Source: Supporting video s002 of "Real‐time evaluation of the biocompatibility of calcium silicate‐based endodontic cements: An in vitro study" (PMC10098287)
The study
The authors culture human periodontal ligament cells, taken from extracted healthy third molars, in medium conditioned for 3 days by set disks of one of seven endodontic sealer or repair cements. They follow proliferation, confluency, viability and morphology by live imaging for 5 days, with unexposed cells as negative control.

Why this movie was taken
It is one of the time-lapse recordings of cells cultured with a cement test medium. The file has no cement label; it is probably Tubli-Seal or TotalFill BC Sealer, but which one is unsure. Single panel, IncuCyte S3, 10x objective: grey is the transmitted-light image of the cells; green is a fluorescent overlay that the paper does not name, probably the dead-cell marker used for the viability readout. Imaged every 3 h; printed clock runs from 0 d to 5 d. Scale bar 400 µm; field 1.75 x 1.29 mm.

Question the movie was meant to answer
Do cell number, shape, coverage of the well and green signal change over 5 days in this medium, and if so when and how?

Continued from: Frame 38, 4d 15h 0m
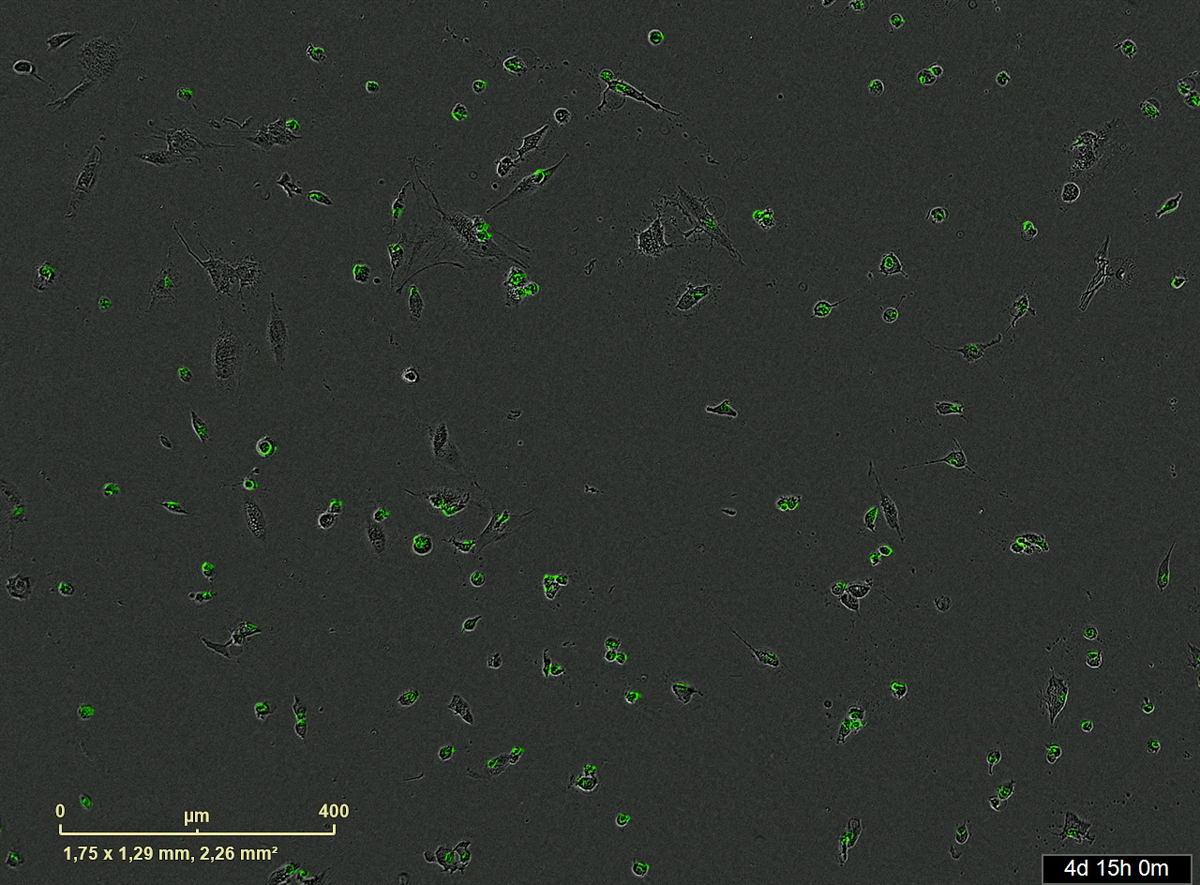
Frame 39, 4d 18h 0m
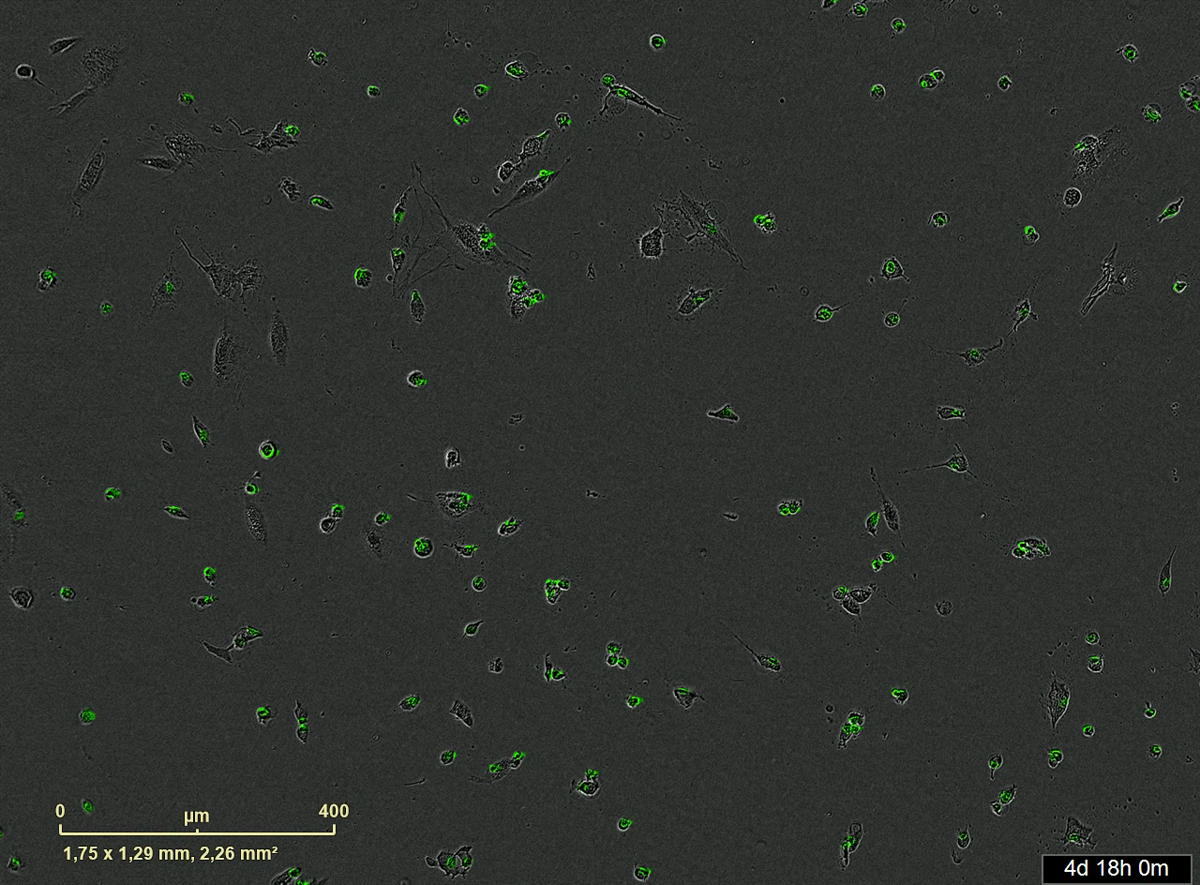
The last spread cells of the left group are still losing adhesion, and one more rounding is resolved as death. The lower-group spindle that rounded by 4 d 15 h is now positive and still single, so it was injured rather than in mitosis; if the marker reports membrane breach, its lag was less than 6 h. A corpse-bearing cell in the lower cluster pulls in its long processes and becomes a compact, positive oval. The signal could be its own or the attached corpse's. Above it, a cell with a broad, thin margin contracts to a bright-edged, unlabelled body.

Retraction also reaches the largest upper-cluster cell, whose broad lamella shrinks to strands that are probably retraction fibres, while its body stays spread. In the upper-centre group, the frayed cell that had broadened at 96 h now compacts, so its recovery was temporary. A few spindles hold their adhesions, but I see no clear division.

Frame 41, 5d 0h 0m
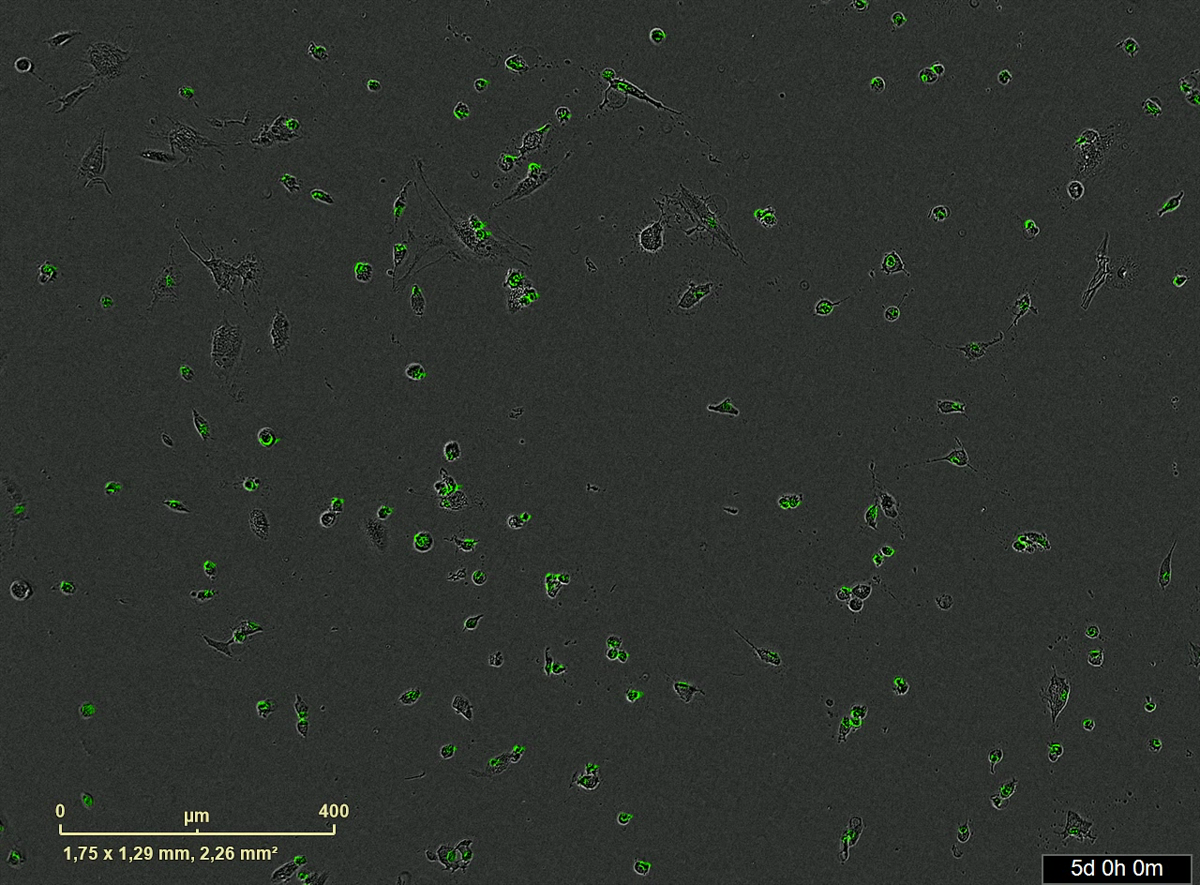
At day 5 the culture is still losing its last cells, and those that contracted earlier keep losing membrane integrity. The bright-edged lower-cluster body that had just contracted is positive by 4 d 21 h, as is a ragged body in the upper cluster; a rounded upper-centre cell follows by 5 d. The compact, positive oval is now an unlabelled round cell with a small labelled body beside it, so its signal probably came from the attached corpse. Its corpse-bearing neighbour retracts its long process and breaks into lobes, probably blebbing, and a spindle right of centre pulls in.

Some adhesion survives: one left-group cell broadens into an oval, and an upper-left spindle spreads into a triangular shape with new processes.

Over 5 days, early migration gave way by about 21 h to retraction, then mostly delayed labelling, with no convincing division and falling coverage. This fits sustained cytotoxicity, but without the cement label or a control here, the toxicant remains a guess.

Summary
Periodontal ligament fibroblasts need focal adhesions and actin tension to spread, crawl and later form a confluent sheet. Here they began attached and polarised, with almost no labelled cells, and over the first 6 h they crawled, spread and tore free of stuck tails. By 21 h many had retracted or rounded, and new labelled bodies had been appearing mainly since 18 h. Between 21 h and 1 d 12 h these rose from roughly ten to about forty, mostly cells that had already contracted. If the marker reports membrane breach, loss of adhesion usually came before loss of integrity, by hours to most of a day.

Labelling then slowed, while spread survivors, mainly in the left and upper groups, kept migrating. From about 4 d 6 h this reserve failed too, sometimes contracting and labelling within one 3 h interval. By 5 d most remaining bodies were compact or labelled. Probably, accumulated injury outpaced the cells' capacity to repair and re-adhere.

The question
All four measures change. Intact, spread cells fall in number without any convincing division. Shape shifts from long spindles (0 d) to retracted and rounded cells, clearly by 21 h. Coverage starts low and never approaches confluence; the area occupied by cells and bodies shrinks by roughly a tenth by 2 d 15 h and a fifth by 5 d, and much of what remains is dead. Labelled bodies rise from one at the start to about forty at 1 d 12 h, sixty at 2 d 3 h and about 110 at 5 d.

The movie answers what changed and when clearly, but how only partly. The marker is unnamed, and some signal belongs to attached corpses. Two of the study's other recordings, whose labels are not known, show cells at least doubling their coverage with no more than five labelled bodies at 5 d, so repeated imaging and the marker alone probably do not cause this loss. A third has about sixty labelled bodies by 6 h, so this culture's decline is delayed by comparison. In other work on these fibroblasts, a zinc oxide-eugenol sealer cut proliferation while a calcium silicate sealer was relatively harmless (PMC3164599), but without the label the cause here cannot be assigned.

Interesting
Corpses sit on living spindles and move with them, notably in the left group from about 1 d 15 h. Stressed fibroblasts may be engulfing neighbours, as fibroblasts are known to do (PMC5712531), but one carrier later lost its corpse, so simple sticking is at least as likely. Confidence in the association is high, in engulfment low. Confocal imaging with membrane and acidification dyes would test it.

Some labelled cells keep their shape for days: a tailed stellate cell right of centre is labelled by 27 h and still has its processes at 5 d. Its cytoskeleton may be fixed in place, perhaps by leachate chemistry. The persistence is clear, the cause a guess. Actin staining and comparison with detergent-killed cells would help.

A compact round body at lower right, absent at the start, is present at 3 h and stays unchanged and unlabelled to 5 d. It may be a dead cell that settled there and that the marker misses, or a dormant one. Confidence in its persistence is high, in its state low; an ATP or mitochondrial-potential dye, or washout to fresh medium, would distinguish these.

